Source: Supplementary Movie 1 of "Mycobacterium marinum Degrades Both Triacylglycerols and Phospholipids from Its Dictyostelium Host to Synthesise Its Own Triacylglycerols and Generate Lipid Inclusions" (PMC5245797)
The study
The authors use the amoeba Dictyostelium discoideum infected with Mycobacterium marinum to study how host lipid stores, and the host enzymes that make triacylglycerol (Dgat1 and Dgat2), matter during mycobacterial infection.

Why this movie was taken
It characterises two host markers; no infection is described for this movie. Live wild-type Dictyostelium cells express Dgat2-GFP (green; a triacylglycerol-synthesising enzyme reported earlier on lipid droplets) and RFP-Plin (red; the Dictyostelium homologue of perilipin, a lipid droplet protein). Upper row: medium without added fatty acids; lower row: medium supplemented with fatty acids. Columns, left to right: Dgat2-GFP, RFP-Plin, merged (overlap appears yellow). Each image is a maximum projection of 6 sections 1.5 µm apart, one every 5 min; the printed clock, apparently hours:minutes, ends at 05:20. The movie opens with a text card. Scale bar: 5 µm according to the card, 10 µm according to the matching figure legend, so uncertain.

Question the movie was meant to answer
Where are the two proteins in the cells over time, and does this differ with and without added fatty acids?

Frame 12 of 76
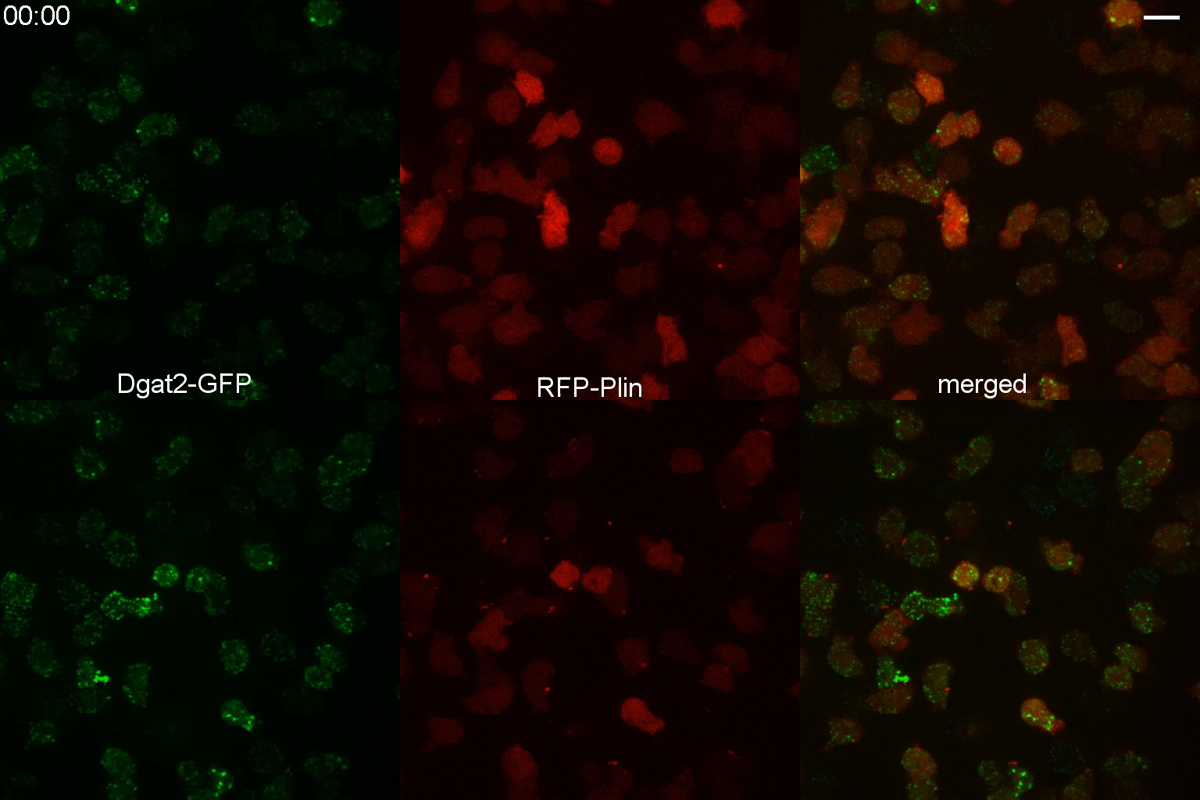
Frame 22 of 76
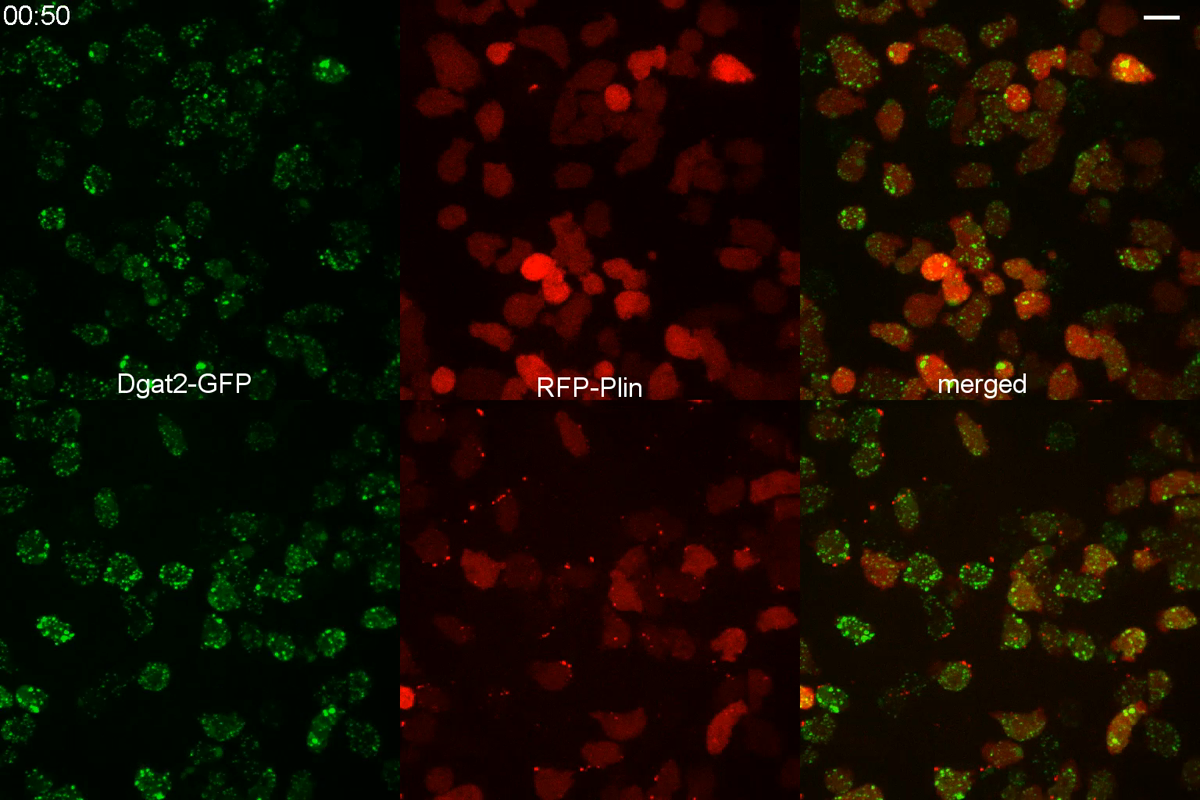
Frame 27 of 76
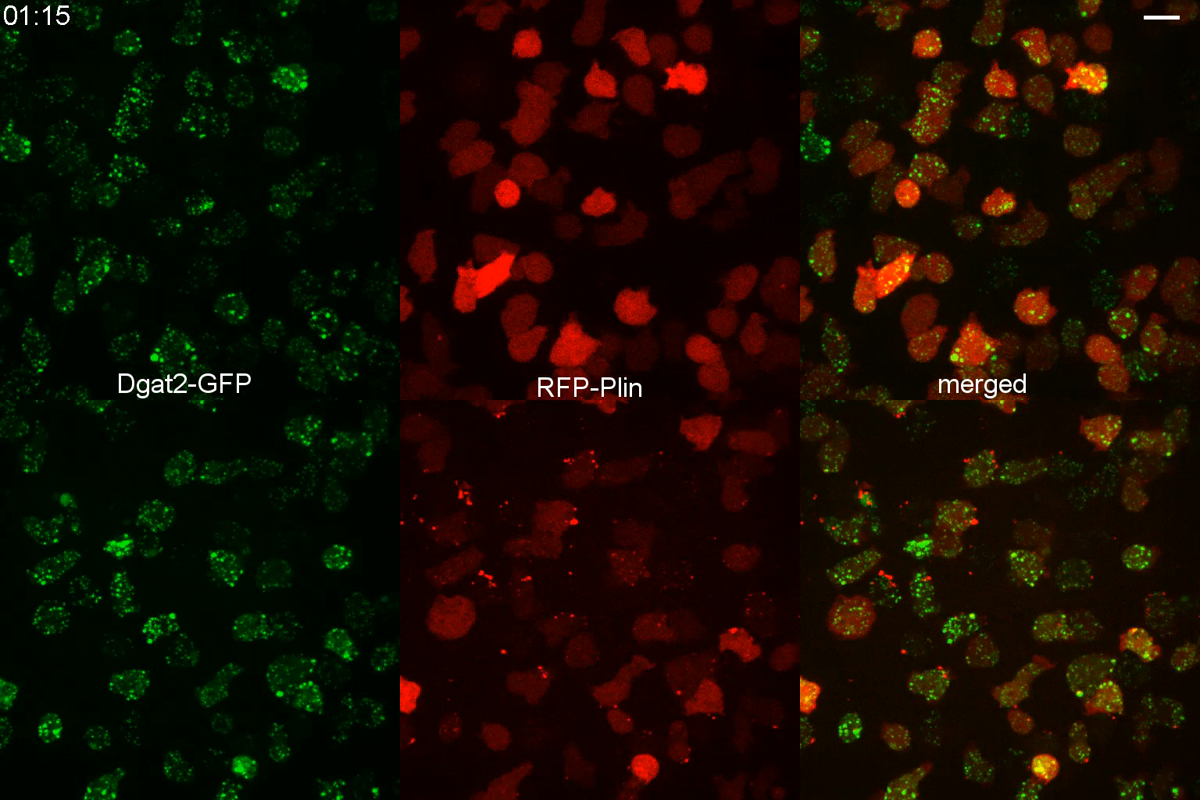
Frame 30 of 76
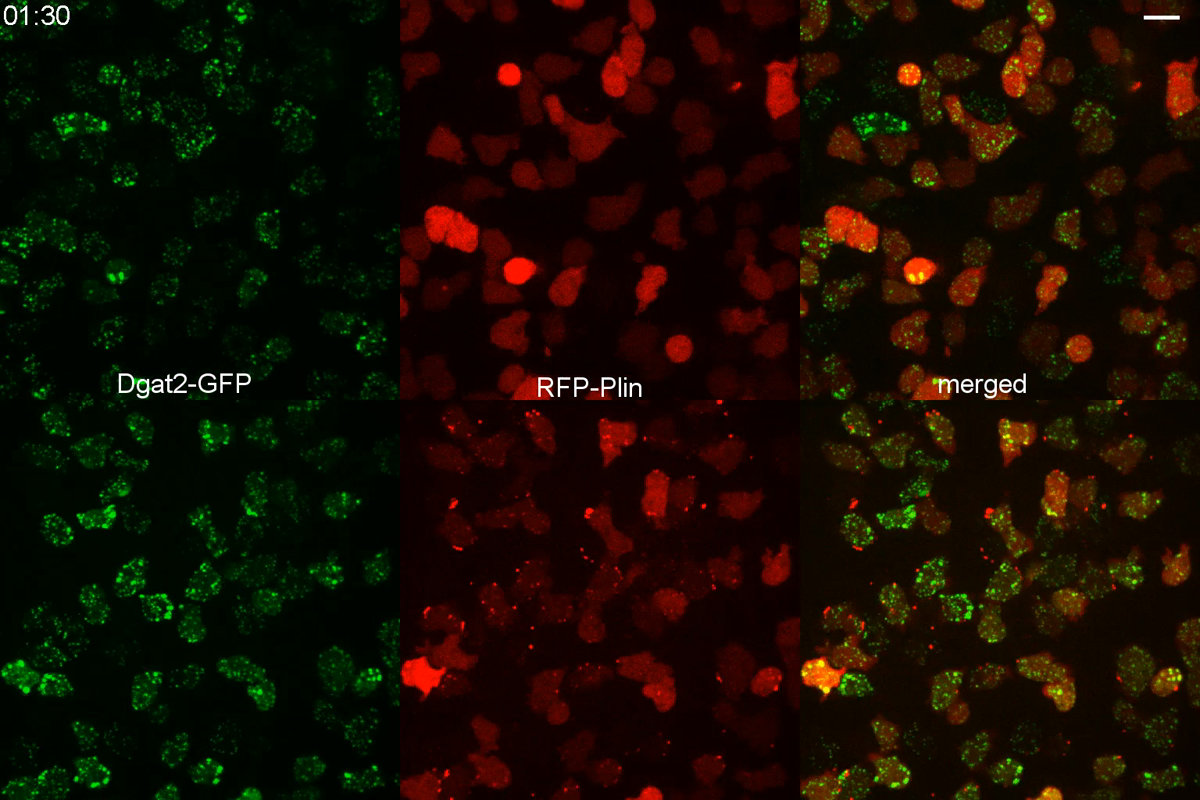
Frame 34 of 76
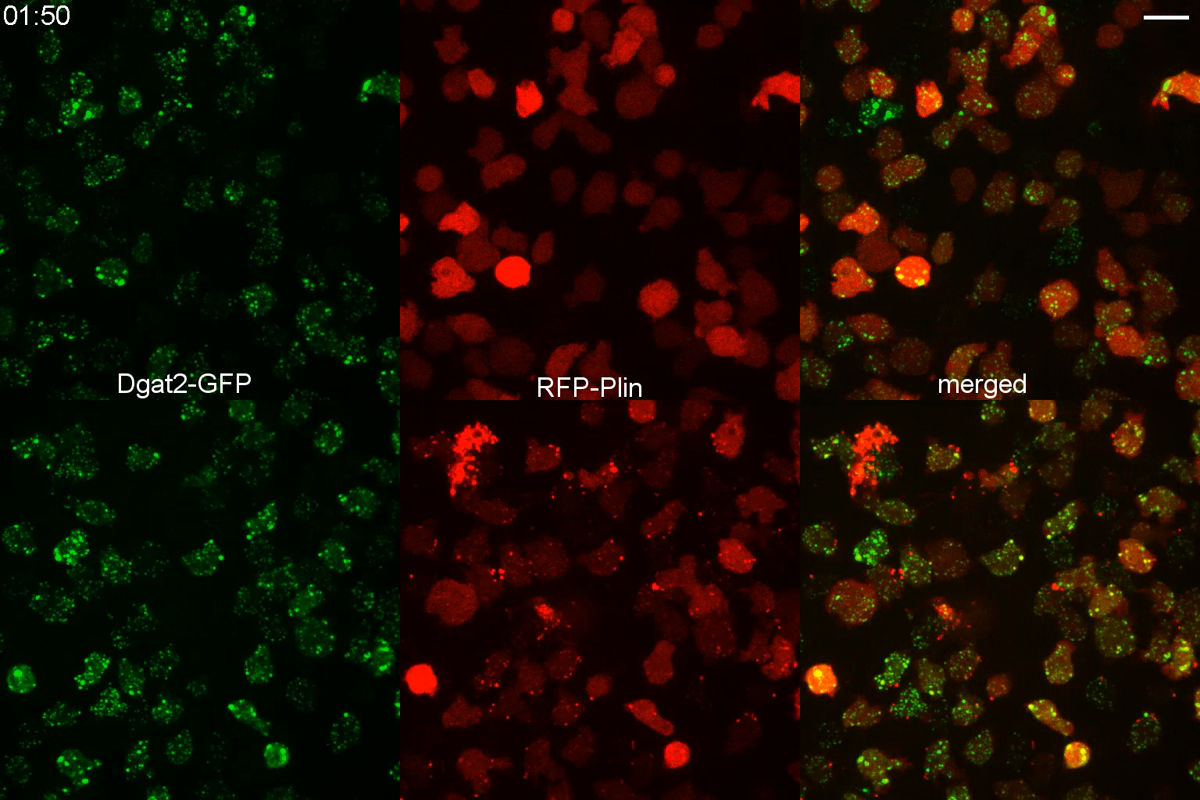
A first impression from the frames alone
Fed cells seem to gain total Plin as well as move it onto spots. Seen in frames: the fed RFP-Plin field starts dimmer than the unfed one and ends with many bright cells, while the unfed field changes less. Diffuse Plin remains in many fed cells even as spots brighten, whereas pure redistribution of a fixed pool should dim the cytosol. Established elsewhere: some mammalian perilipins are degraded when not bound to lipid and stabilised on droplets. Inference: stored lipid may protect Dictyostelium Plin from turnover, or feeding may raise its synthesis. Rounding, crowding, arrival of brighter cells and the maximum projection's bias toward concentrated spots could all mimic this.

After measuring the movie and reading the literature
Fed amoebae's lipid-coat protein signal rises, cause unclear
In one dish of amoebae given fatty acids, the red signal of a tagged lipid-droplet coat protein keeps rising, on droplets and between them, while one unfed dish levels off after the first hour; whether this means more protein, and why, is untested.

What could not be tested comes first. The movie gives one fed and one unfed field, as compressed maximum projections. There is no raw z-stack, reference protein, blot or translation block, so neither total protein nor mechanism is settled. Long single-cell tracks, the most direct test available, did not separate the dishes: mean red rose in 69% of 35 fed and 67% of 12 unfed tracks.

The observation as written does stand. Fed RFP-Plin rises from 17 to 50 in field mean; unfed goes from 29 to about 40 and back to 36. Part of the first-hour rise is shared by dishes and colours, so I set it aside. After frame 34 per-cell red rises 1.58-fold in the fed field (378 to 661 cell-frames per window) and stays level in the unfed one. The trend is the same in round and elongated fed cells, while green does not rise. The space between spots brightens 1.48-fold, in four of four quadrants.

Is this redistribution seen through a projection? In an idealised simulation, moving a fixed pool to droplets inflates the projected mean by 1.1 to 1.3 fold at the spot contrast seen, and leaves the cytosol level or dimmer. Redistribution alone does not fit. Whether individual cells gain is less sure. Of 468 fed links between neighbouring frames 253 brighten, against 101 of 224 unfed; the difference is +0.34 per hour (0.02 to 0.67), partly because unfed cells fade. Within fed links alone the cytosolic rise is not distinct from zero. Summed red in elongated fed cells is nearly flat. Better survival or arrival of bright cells, a rising fed background and uptake of red-only material (one clump followed) remain open.

The proposed cause, protection of Plin by stored lipid, is untested and not favoured. Protecting only the bound form should not raise the free pool. Dgat2-GFP also holds up better in fed than unfed cells, so the advantage is not special to Plin. The reporter is a plasmid transgene. In mammalian cells an N-terminally tagged Plin2 did not rise with oleate, and RFP-Plin is named as an N-terminal fusion.

The source paper reports relocation only; Fig 1B, the one figure of this experiment, shows single stills. Lipid-dependent perilipin abundance is known in mammals. I found no report for Dictyostelium, but two likely papers were not readable. Summed z-stacks in tracked cells with a soluble reference protein, and a blot after translation block, would decide it.

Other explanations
1) Projection bias on a fixed pool: explains part of the spot and mean gain, not the cytosolic rise; about 0.1 as sole cause.
2) Rounding, haze, panel-wide optical or focus change: round cells go from 21% to 40% of fed cells. Against: red slope is the same in round (+0.16/h) and elongated (+0.15/h) fed cells, and green does not rise (-0.03/h). For: fed red background rises about 11 to 13.5, and summed red in elongated cells is almost flat. About 0.25 with rival 1.
3) Arrival or better survival of brighter cells, crowding: objects 31 to 74 (partly better splitting), mask coverage 32-39% throughout. Frame links favour within-cell gain but only weakly (fed minus unfed +0.34/h, 0.02..0.67) and tracks do not, so it is not excluded; about 0.2.
4) Uptake of red-only material: specks and clumps lie outside fed cells from about f18, a large one appears at f32 and cells around it hold red spots by f38 (visual, one clump followed). Identity unknown (debris, fatty-acid aggregates, autofluorescence). Local contributor; about 0.1.
5) Dish differences in bleaching or expression: unfed green declines -0.21/h, fed green holds at -0.03/h. Linked green also differs by +0.45/h (-0.06..0.98). So the fed advantage is not Plin-specific.
6) Selective stabilisation of lipid-bound Plin: should raise the bound but not the free pool. The transgene is on plasmid pDEXRH (actin-15 promoter is background knowledge), so native-gene induction is unlikely to be what is seen.
These overlap and are not meant to sum to one.

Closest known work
Nearest: PMC4753471 (opened, passages): oleate raises exogenous mammalian Plin2 by sparing the cytosolic form from the proteasome. Same: lipid feeding raises a transgenic perilipin. Differs: mammalian Plin2, shown by blots and MG-132; and N-terminally tagged Flag-Plin2 was NOT increased, relevant because RFP-Plin is named as an N-terminal fusion. Left as new: only a possible rise in Dictyostelium Plin, including the free pool, in one field.
PMC8460263 (opened, passages): zebrafish; PLIN2 is stable only on droplets, whereas Plin3-RFP is cytosolic when unfed and shows less cytoplasmic signal after a meal. Here the cytosol does not dim.
PMC10259473 (opened, passages): palmitate-fed Dictyostelium with mCherry-Plin; LD number, size and Plin shedding, no Plin amount found.
PMC5612234 (opened, passages): palmitate induces LDs in Dictyostelium within 3 h, cultures grew slightly faster; no Plin level found.
Du et al. 2013 and Barisch et al. 2015 did not come up in search and were not read; they could hold Plin blots or RNA.

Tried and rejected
Long tracks: few, and they did not separate the dishes; reported as evidence against, with pairwise links as the better-powered but weak test. Bright stationary cell at the left of the fed panel as gain control: saturated and variable, unusable. Background noise as gain check: fed red noise SD 0.41-0.57 from f24, apart from 0.73 at f28, no steady rise; compression makes it weak. Display mapping: merged and single panels keep the same near-linear relation, but a rescale common to both is not excluded. Frame 12 as baseline rejected because both colours and dishes brighten in the first hour.

